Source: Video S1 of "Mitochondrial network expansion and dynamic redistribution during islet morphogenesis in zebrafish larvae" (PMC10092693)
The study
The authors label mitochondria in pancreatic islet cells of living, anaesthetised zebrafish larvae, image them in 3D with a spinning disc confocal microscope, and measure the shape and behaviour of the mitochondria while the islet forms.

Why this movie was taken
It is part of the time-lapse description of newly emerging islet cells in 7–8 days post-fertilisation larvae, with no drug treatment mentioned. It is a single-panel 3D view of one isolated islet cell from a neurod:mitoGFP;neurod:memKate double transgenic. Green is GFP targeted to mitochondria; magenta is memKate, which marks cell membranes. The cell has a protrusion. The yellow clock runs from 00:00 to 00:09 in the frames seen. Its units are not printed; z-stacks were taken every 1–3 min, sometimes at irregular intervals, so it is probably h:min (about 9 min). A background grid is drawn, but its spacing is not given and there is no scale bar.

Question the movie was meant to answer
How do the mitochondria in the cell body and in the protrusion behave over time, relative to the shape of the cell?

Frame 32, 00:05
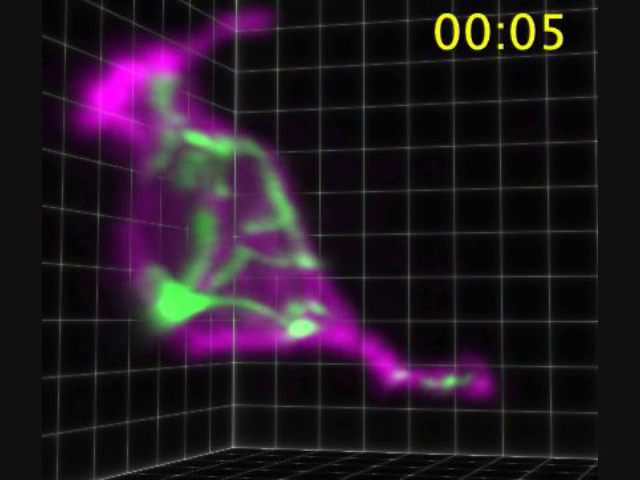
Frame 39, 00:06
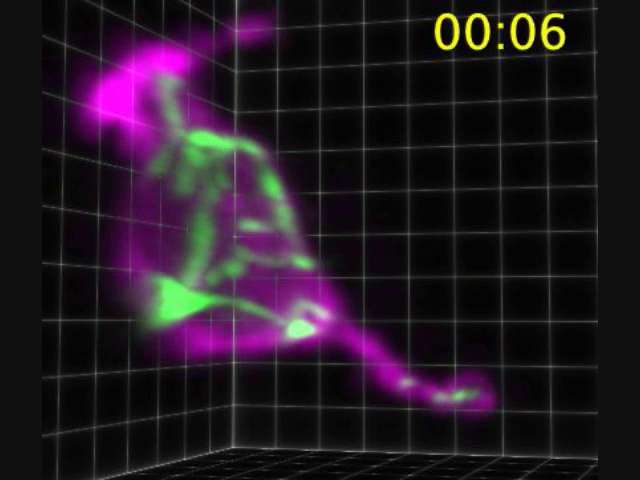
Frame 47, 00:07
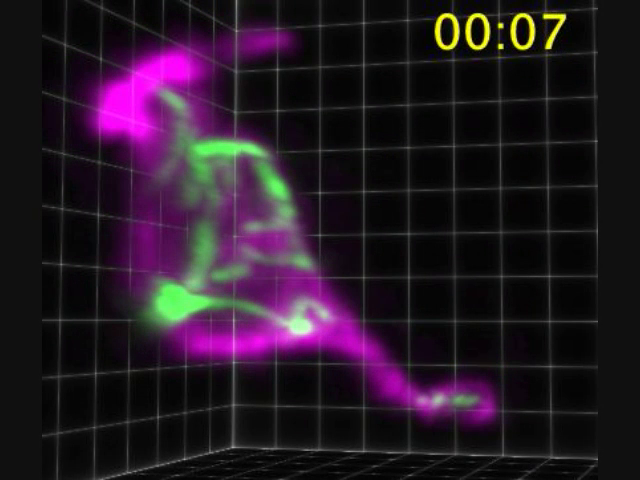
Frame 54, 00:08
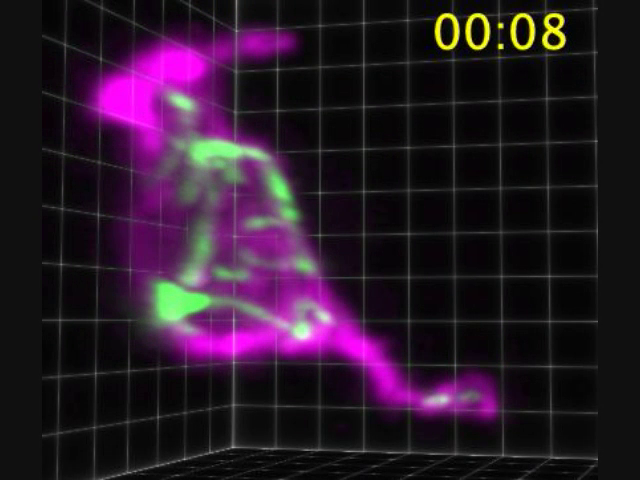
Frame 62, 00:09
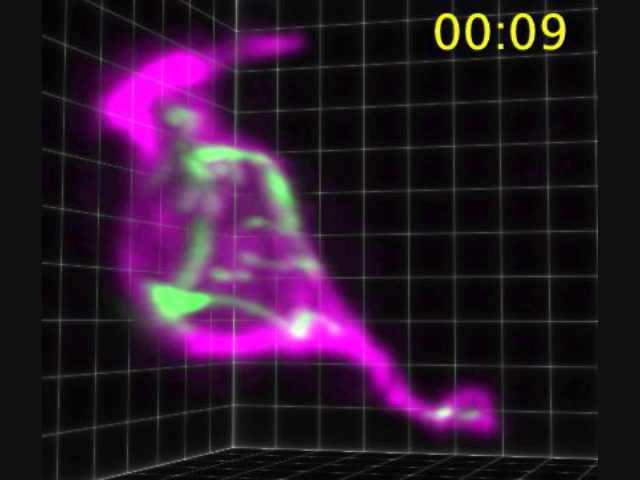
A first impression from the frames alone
Possible partner exchange: the outer mitochondrion splits and its inner half joins the mitochondrion arriving from the shaft. Seen: at 00:05-00:06 the outer mitochondrion is a beaded strand with the shaft mitochondrion well behind it. At 00:07 three pieces lie in a row. The outer two hold the places of the strand's two halves, and the shaft piece has closed up behind them. At 00:08 the inner two are one stronger body, and the outer piece is dimmer and still separate. Inference: the net result is two organelles again, but the inner one may contain half of the former outer one. Fission and then fusion in about two minutes would mean that even a few discrete protrusion mitochondria can mix contents far from the body network. Established in other cells: fusion and fission can be paired at minute scale. Close apposition or rotation in depth could look the same.

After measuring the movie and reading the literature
Mitochondria bunch up in one protrusion tip
In one protrusion of one living zebrafish islet cell, a mitochondrion from the shaft catches up with a beaded one near the tip and the inner pieces become indistinguishable, but the movie cannot show whether material was swapped or the organelles only touched and turned.

The decisive tests, raw 3D stacks and photoconversion of one mitochondrion, cannot be run on this rendered movie. What follows concerns one encounter in one protrusion of one cell.

A thin protrusion of a young islet cell carries a few mitochondria detached from the body network. The first reader proposed that the outer one divides and its inner half joins a mitochondrion arriving from the shaft.

The rearrangement is seen. Among ten distinct time points, the shaft mitochondrion advances from x=398 to 405 to 422 px at 00:05-00:07 while the innermost strand bead stays near 430-440. At 00:08 no valley separates these two, but one separates them from the outer piece (51 against a peak of 96), and again at 00:09. The drawn grid does not cause it.

Division and joining of membranes are untested. In the authors' rotated view, at the panel that by eye matches 00:07, the strand halves overlap without a dark gap; blur could hide one, so this weakens fission without refuting it. The join is below resolution: two equal beads of this width show no valley at 12 px or less, and the 00:07 beads, moved but never fused, reproduce 00:08 and 00:09 well (R2 about 0.96). Brightness cannot arbitrate: the outer piece loses about 20 thousand units at 00:08 and the inner gains 7, whereas the strand alone had jumped 36% earlier with nothing arriving.

Some measurements favour exchange. In the rigid fit one outer-strand bead ends up with the inner group; the inner body about equals shaft piece plus bead (54.5 against 51.8), and becomes brighter than any earlier piece.

Ordinary shape change is a strong alternative. The outer mitochondrion starts as a bright body with a dim arc and appears as a strand at 00:05. In Video S2 a lone protrusion mitochondrion passes through ring, rod, L and beaded forms. Neither other movie contains an encounter (0 of 2), so repetition is untested.

The paper pictures the sequence in Fig. 5A as discrete units moving distally and mentions fission and fusion for the cell body. Figs 4, S6, S7 and S8 show no such event. The nearest paper opened, PMC3359327, documents division followed by fusion with another partner within a minute in cultured cells; fly axons show related exchange, and in cultured neurons only one contact in fourteen fuses. Only the location would be new.

Verdict (inference): arrival and close grouping are shown; exchange is about 18% likely; apposition with turning or regrouping about 65%.

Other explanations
1. True partner exchange, fission then fusion (about 18%). For: order of pieces; persistent valley; inner sum 54.5 against 51.8; rigid fit moves an outer bead inward. Against: no strand gap in the rotated view; photometric noise (36%) exceeds the transfer; proximal tail persists at t9; unfused beads fit; 1-min sampling; one event.

2. The inner bead was a separate mitochondrion already, hidden beside the outer one until t5; three or more organelles regroup with no fusion (about 20%). For: green outside the shaft piece jumps 63.0 to 85.7 when the 27.8k bead appears at x=430; rigid fit. Against: rotation of one organelle explains the jump too.

3. Fusion without prior fission, or all pieces joined (about 15%). For: nearly continuous signal in Fig. 5A '06:00', '08:00', '30:00'. Against: high-contrast rendering and axial blur join neighbours; the movie view shows a valley.

4. Rendering artefact alone (about 2%). For: grid line, repeats and changing magenta brightness. Against: pieces move over the static grid and appear in the authors' separate rendering.

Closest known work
PMC3359327 (opened; nearest): HeLa and MEF cells. 'Fission followed by fusion'; a mitochondrion divides at 45 s and re-fuses with another at 60 s; the most frequent sequence (0.41 in HeLa). Same: sequence and minute scale. Differs: cultured cells, 15-s sampling, whole cell, many events.
PMC4705540 (opened): fly larval axons; 'combined fusion and fission' with size change between moving and stationary mitochondria; fusion and combined events absent after Opa1 knockdown (0 events, n = 4). Same: discrete mitochondria in a thin process. Differs: neurons, order, quantified.
PMC4798454 (opened): abstract; 1 in 14 contacts fuses in cultured cortical neurons.
PMC3981180 (passages opened): contiguous mitochondria can couple electrically without mixing matrix protein; it cites Liu et al. 2009 (not opened).
PMC8216566 (not opened, abstract): model of motile-stationary exchange by transient fusion.
PMC10092693 (source, opened): pictures this event without calling it exchange.
Left as new: only the place (islet cell protrusion in a live larva), and only if the exchange is real.

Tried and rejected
Intensity budget as a test of transfer: strand alone varied 36%. Valley loss as proof of fusion: two-bead simulation and rigid unfused beads give the same picture. One- against two-component fits: not decisive, nested. Grid as cause of the late valley: rejected. Neck bead as photometric control: invalid. Second encounter in S2, S3: none.

